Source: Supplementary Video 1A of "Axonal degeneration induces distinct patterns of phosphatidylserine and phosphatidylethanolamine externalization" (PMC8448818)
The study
The authors culture purified retinal ganglion cells from postnatal (P2-P7) Sprague Dawley rats, raise intracellular calcium with calcium ionophores as a model of axonal injury, and follow two membrane phospholipids, phosphatidylserine and phosphatidylethanolamine, at the cell surface by live imaging.

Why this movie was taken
It is the transmitted-light (differential interference contrast, DIC) view of one example cell, showing its shape before and after 12 µM ionomycin, a calcium ionophore. Companion videos 1B and 1C show the same cell in the duramycin-GFP (phosphatidylethanolamine) and annexin A5 (phosphatidylserine) channels; neither probe is visible here, and grey levels do not report calcium or lipid. Single panel, 7 frames. The red text gives minutes relative to adding ionomycin, from -20 min (before addition) to 60 min in the last usable frame. No scale bar is given. The paper distinguishes cell body, axon and axon terminals, but nothing is labelled in the frames.

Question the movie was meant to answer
Does the form of the cell body or its processes change after ionomycin is added, and if so, when and where?

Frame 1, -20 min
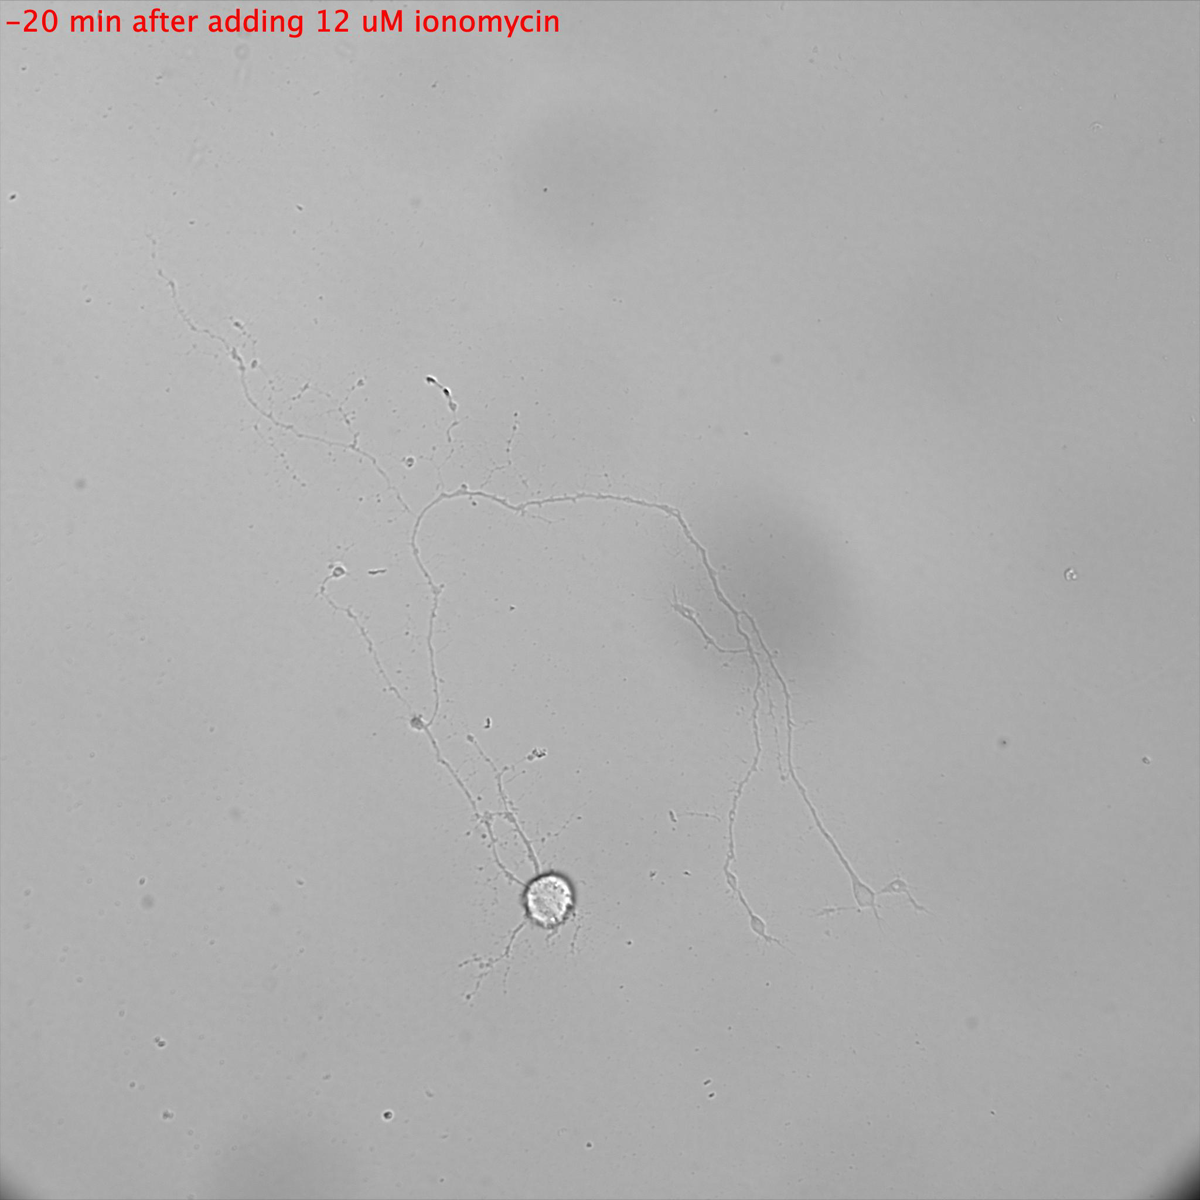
A single retinal ganglion cell, alone in culture, is rebuilding a neuron's layout: one round cell body, several short branched processes around it that are probably dendrites, and one far longer process, probably the axon, which divides into branches. In the eye, such a cell sends its axon through the optic nerve to the brain. Microtubules and motor proteins supply the distant tips, while pumps and exchangers hold resting cytosolic calcium near 100 nM and flippases keep phosphatidylserine and phosphatidylethanolamine mostly on the inner membrane leaflet.

Ionomycin will carry calcium across these membranes, mimicking the calcium entry of axonal injury. In other neurons, sustained calcium activates scramblases, calpains and cytoskeletal breakdown, so the test here is whether soma, shaft or endings change shape, and in what order.

Before the drug, the cell looks intact and probably still growing: its soma has a sharp, smooth outline without blebs, the main axon is continuous, and two long branches end in flared swellings with fine filopodia, resembling growth cones. It is not uniformly smooth, however. The thinner branch on the far side of the axon's bend, and its fine collaterals, already carry small varicosities and dotted stretches, so beading there later cannot by itself be blamed on ionomycin.

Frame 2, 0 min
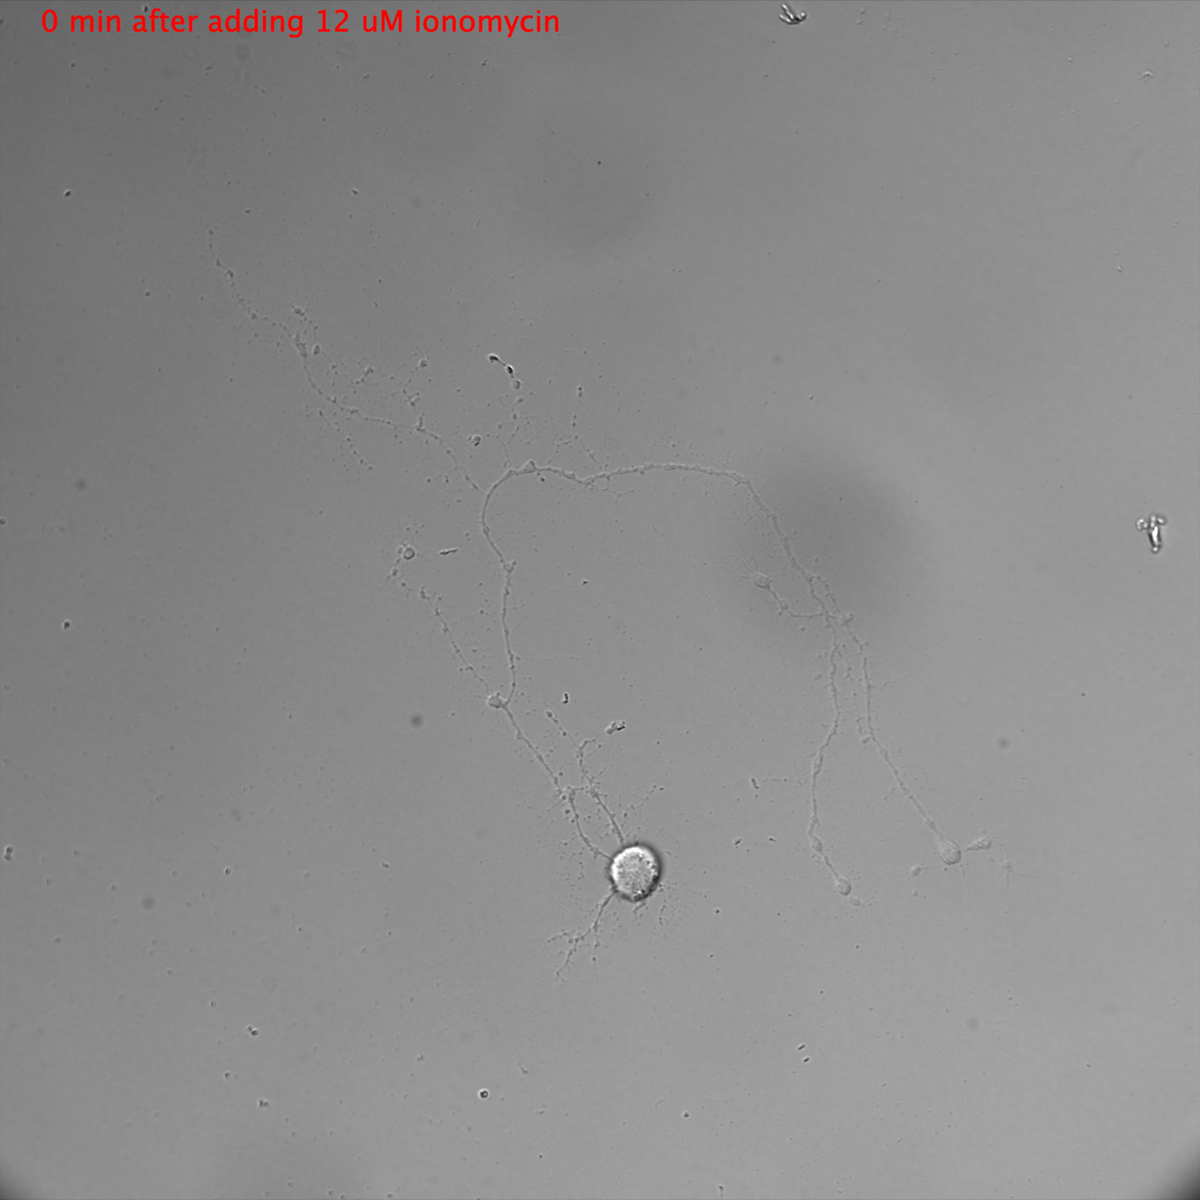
The axon's endings change shape first, while the cell body and the main axon's course hold. The two long branches have lost the tapered, forward-reaching outlines of growth cones and now end in rounded bulbs, and the short side branch near the fork has rounded up at its tip too. A short side process beside one ending has shrunk to a bead still joined by a fine thread. The endings have kept their distance from the soma (the whole cell moved because the dish shifted and turned slightly), so they have rounded in place rather than retracted.

Filopodia have not gone: fine hairs still fringe the bulbs and shafts, and straight ones fan out from the side branch's tip. The branch shafts look more knotted, though slightly altered focus and contrast make that less certain. The soma remains round and unblebbed.

Bulbs that round up while keeping their fringe suggest local swelling, or loss of the growth cone's inner cytoskeleton, more than wholesale loss of filopodial actin; in other neurons, raised calcium can collapse growth cones. However, the 20-minute gap spans the addition, so handling or spontaneous collapse just before ionomycin cannot be excluded.

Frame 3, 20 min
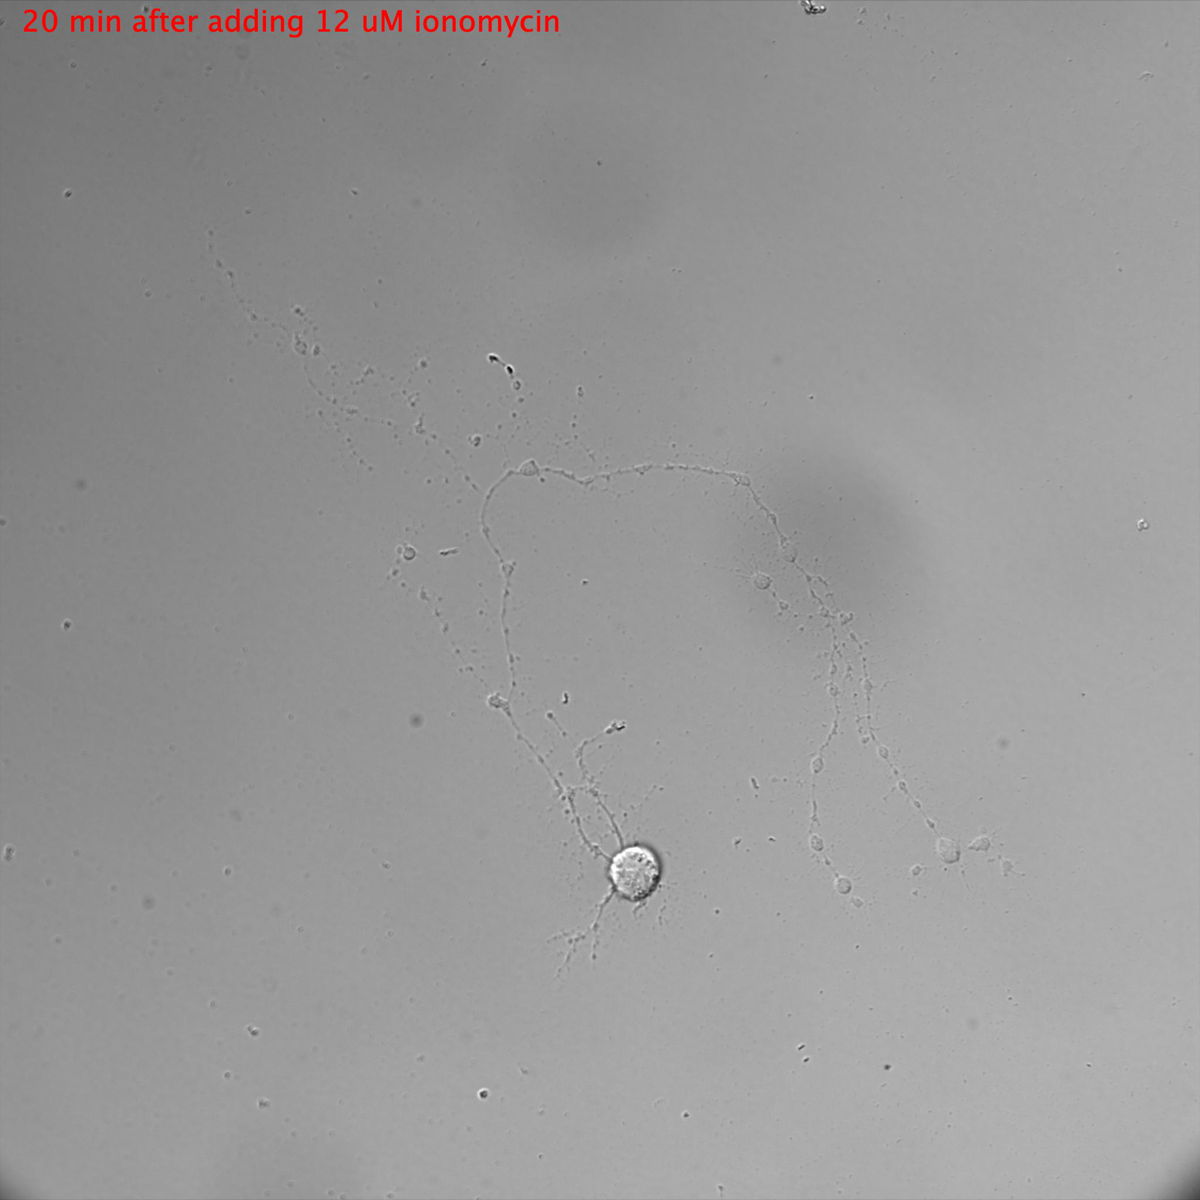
The axon is now beading along its length, with its distal branches affected most. The two long branches, fairly even cords at 0 min, have become strings of rounded swellings joined by thin threads, and their end bulbs are rounder and slightly larger. The short side branch near the fork has broken up into separate beads, although threads too fine for DIC may still link them. New or larger swellings also mark the axon just before the fork and at its bend, while the stretch nearer the soma remains continuous.

The beads form in place, without retraction, so cytoplasm is probably redistributing into them as the shaft between thins. Calcium-driven microtubule loss and calpain cleavage of the cytoskeleton, with osmotic swelling, could produce this; stalled transport may add to it.

The soma keeps its size and shows no blebs, though its surface looks coarser, and its short processes change little. The dish stayed still this time, so the beading is real, and its progression makes a passing handling effect less likely.

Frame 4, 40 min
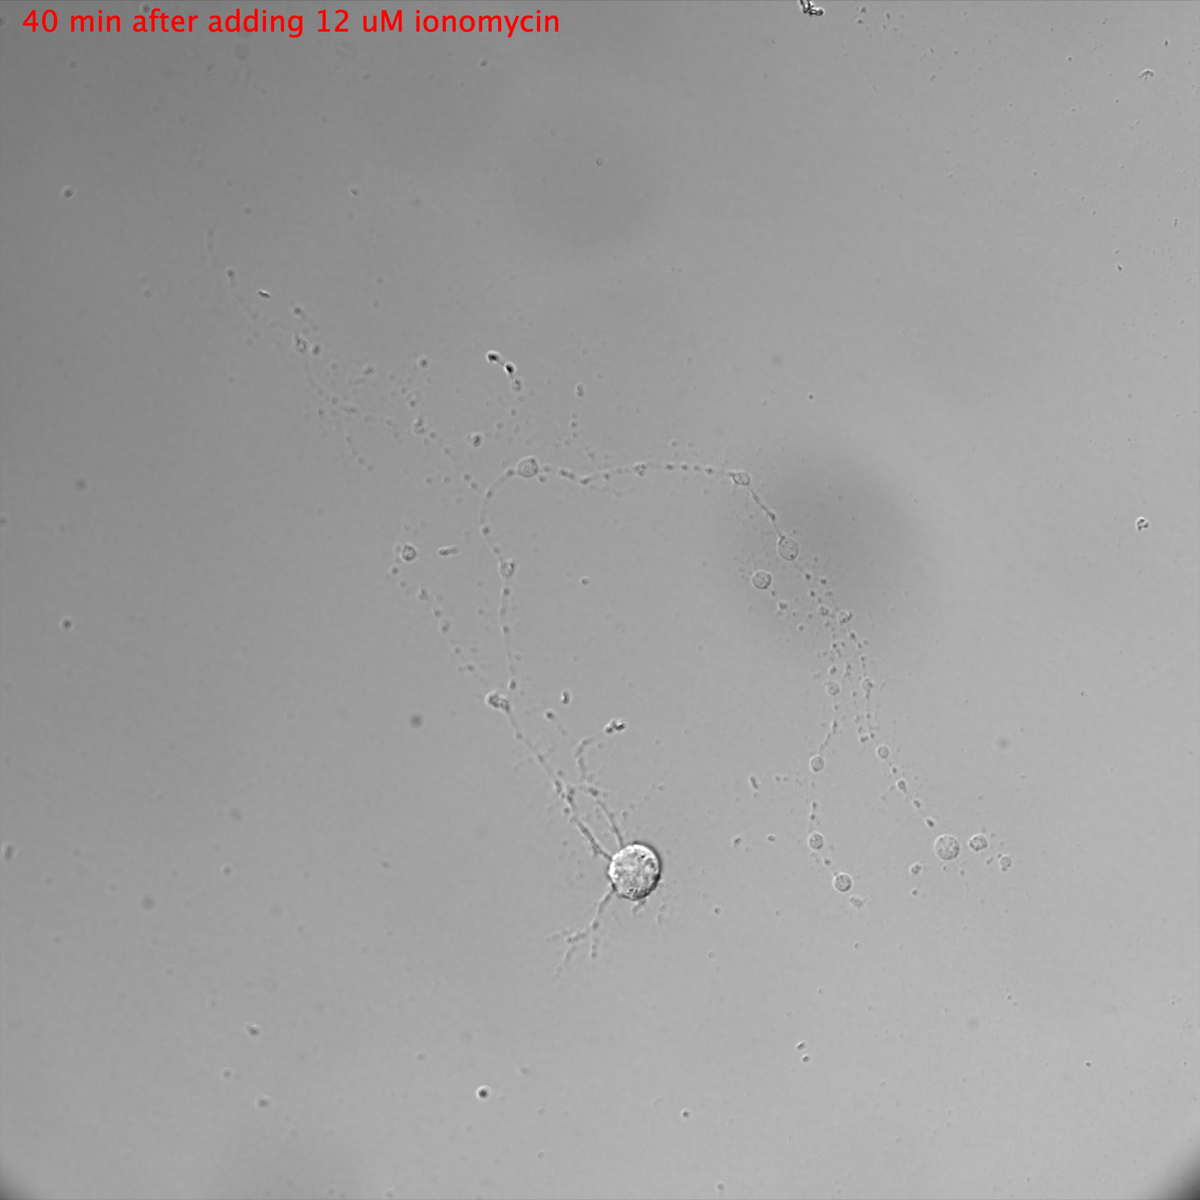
The axon is passing into more extreme beading, still most advanced distally. Along the two long branches, irregular swellings have become nearly spherical beads strung on very thin threads. The swelling just before the fork has ballooned into a sphere about half as wide as the soma, and the one at the bend has rounded up too.

Beading has also spread toward the soma: the stretch between bend and fork is now largely a row of beads, and small round ones dot the axon on the soma's side of the bend. The stretch closest to the soma still looks largely continuous. Focus has drifted away from the substrate, blurring fixed debris as well as filopodia, so the fainter hairs, twigs and linking threads cannot be read as lost.

The beads keep their positions, so this is in-place breakdown rather than retraction. Their rounding suggests that membrane tension now sets their shape, probably because calpain and microtubule loss have removed internal support. The pre-fork sphere has grown as well as rounded, so fluid entry or cytoplasm drawn from the thinning shaft probably contributes. The soma remains round, similar in size and unblebbed, and its short processes persist.

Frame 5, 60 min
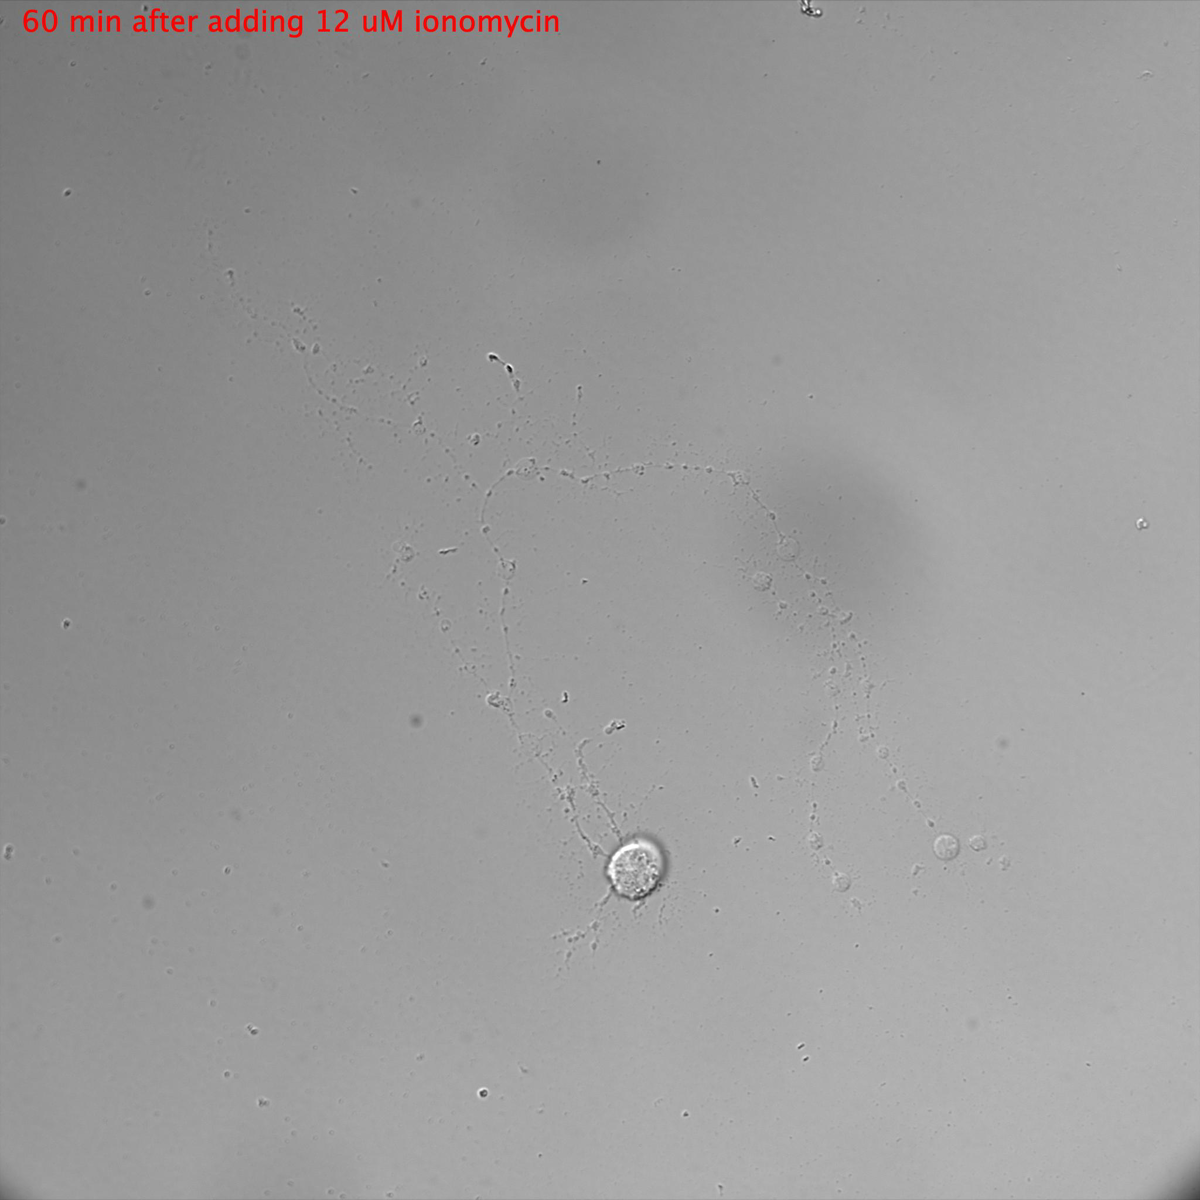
The breakdown has now reached the part of the axon nearest the soma, and the soma itself has begun to change. On that stretch, still a cord at 40 min, a thin-walled translucent balloon about half as wide as the soma has appeared, and the shaft around it is granular. The short processes beside the soma look knotted and partly broken into beads. Damage that began at the endings now involves nearly the whole arbor, in place and without retraction; fine threads still join many beads, so complete severing is not shown.

The soma stays round, but a smooth, clear crescent now bulges from one flank, up to roughly an eighth of its diameter thick, outside the granular cytoplasm. It was absent at 0 and 20 min at similar focus, so it is probably a broad bleb or swelling. In other neurons, influx of calcium, sodium and water causes swelling and blebs, where membrane separates from its supporting cortex [PMC3758302].

Distally, several beads that were crisp spheres, including some near the fork and along one branch, look grainy, uneven and fainter, while the largest end bulb stays round. Focus is back near that of 20 min, so this is probably real deflation or rupture. Fine particles around soma and processes were already there earlier, so they are not evidence of new shedding.

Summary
A retinal ganglion cell's long axon depends on microtubules, transport from the soma and low resting calcium; ionomycin lets calcium cross its membranes. At -20 min the cell looked intact, with growth-cone-like endings, although its thin far branch was already varicose. By 0 min the endings had rounded into bulbs that still carried fine filopodia. By 20 min the long distal branches were strings of swellings, with new swellings at the axon's bend and before its fork. By 40 min many swellings were nearly spherical, the one before the fork was about half the soma's width, and beading had spread toward the soma. By 60 min a translucent balloon had formed on the axon near the soma, the short processes looked knotted and partly beaded, and several distal beads had become grainy and uneven. The arbor broke down in place, without visible retraction. The soma stayed round but by 60 min had gained a smooth, clear crescent along one flank, probably a broad bleb or swelling. Calcium-driven calpain activity, microtubule loss and osmotic swelling probably contributed, but DIC shows none of them directly.

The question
Yes: the processes change markedly and early, the cell body modestly and late. Endings round up between -20 and 0 min, distal branches bead by 20 min, beading spreads along the axon by 40 min, and by 60 min the segment nearest the soma, the short processes and the soma's edge change too. The movie answers clearly where and roughly when shape changes, best in the 0, 20 and 60 min frames, which share similar focus; fine threads and filopodia cannot be judged at 40 min. It only partly answers whether ionomycin is the cause: it shows one cell with no vehicle control, and the first change falls in the interval spanning addition. In the companion videos both lipid probes brighten on this cell over that same interval, which suggests the drug was already acting in the frame labelled 0. True severing is unresolved.

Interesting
First, the largest swellings form at endings, at the bend, near the fork and finally near the soma, and some enlarge where small varicosities already existed. Organelle clusters or weaker microtubule support may predispose these sites. The pattern is fairly clear, its cause speculative; imaging mitochondria and microtubules before ionomycin would test it.

Second, beads lose their smooth outline unevenly: by 60 min several are grainy while the largest end bulb stays round. In the file's later frames the big swelling before the fork (by 80 min) and then that end bulb (by 100 min) lose their round form as well, which favours rupture or deflation one bead at a time. In injured mouse sympathetic axons, calcium-rich spheroids rupture and admit external dextran from about 50 min [PMC7508847]. An external dye would test for rupture here, and photobleaching a cytosolic dye would test whether beads remain connected.

Third, the axon nearest the soma and the soma itself outlast the distal branches although the drug presumably reaches all of them. Thin branches may load calcium faster for their volume, or the proximal axon and soma may buffer it better. The order is clear in this cell; calcium imaging with caliber-matched segments and compartment-restricted ionomycin would test the explanations.

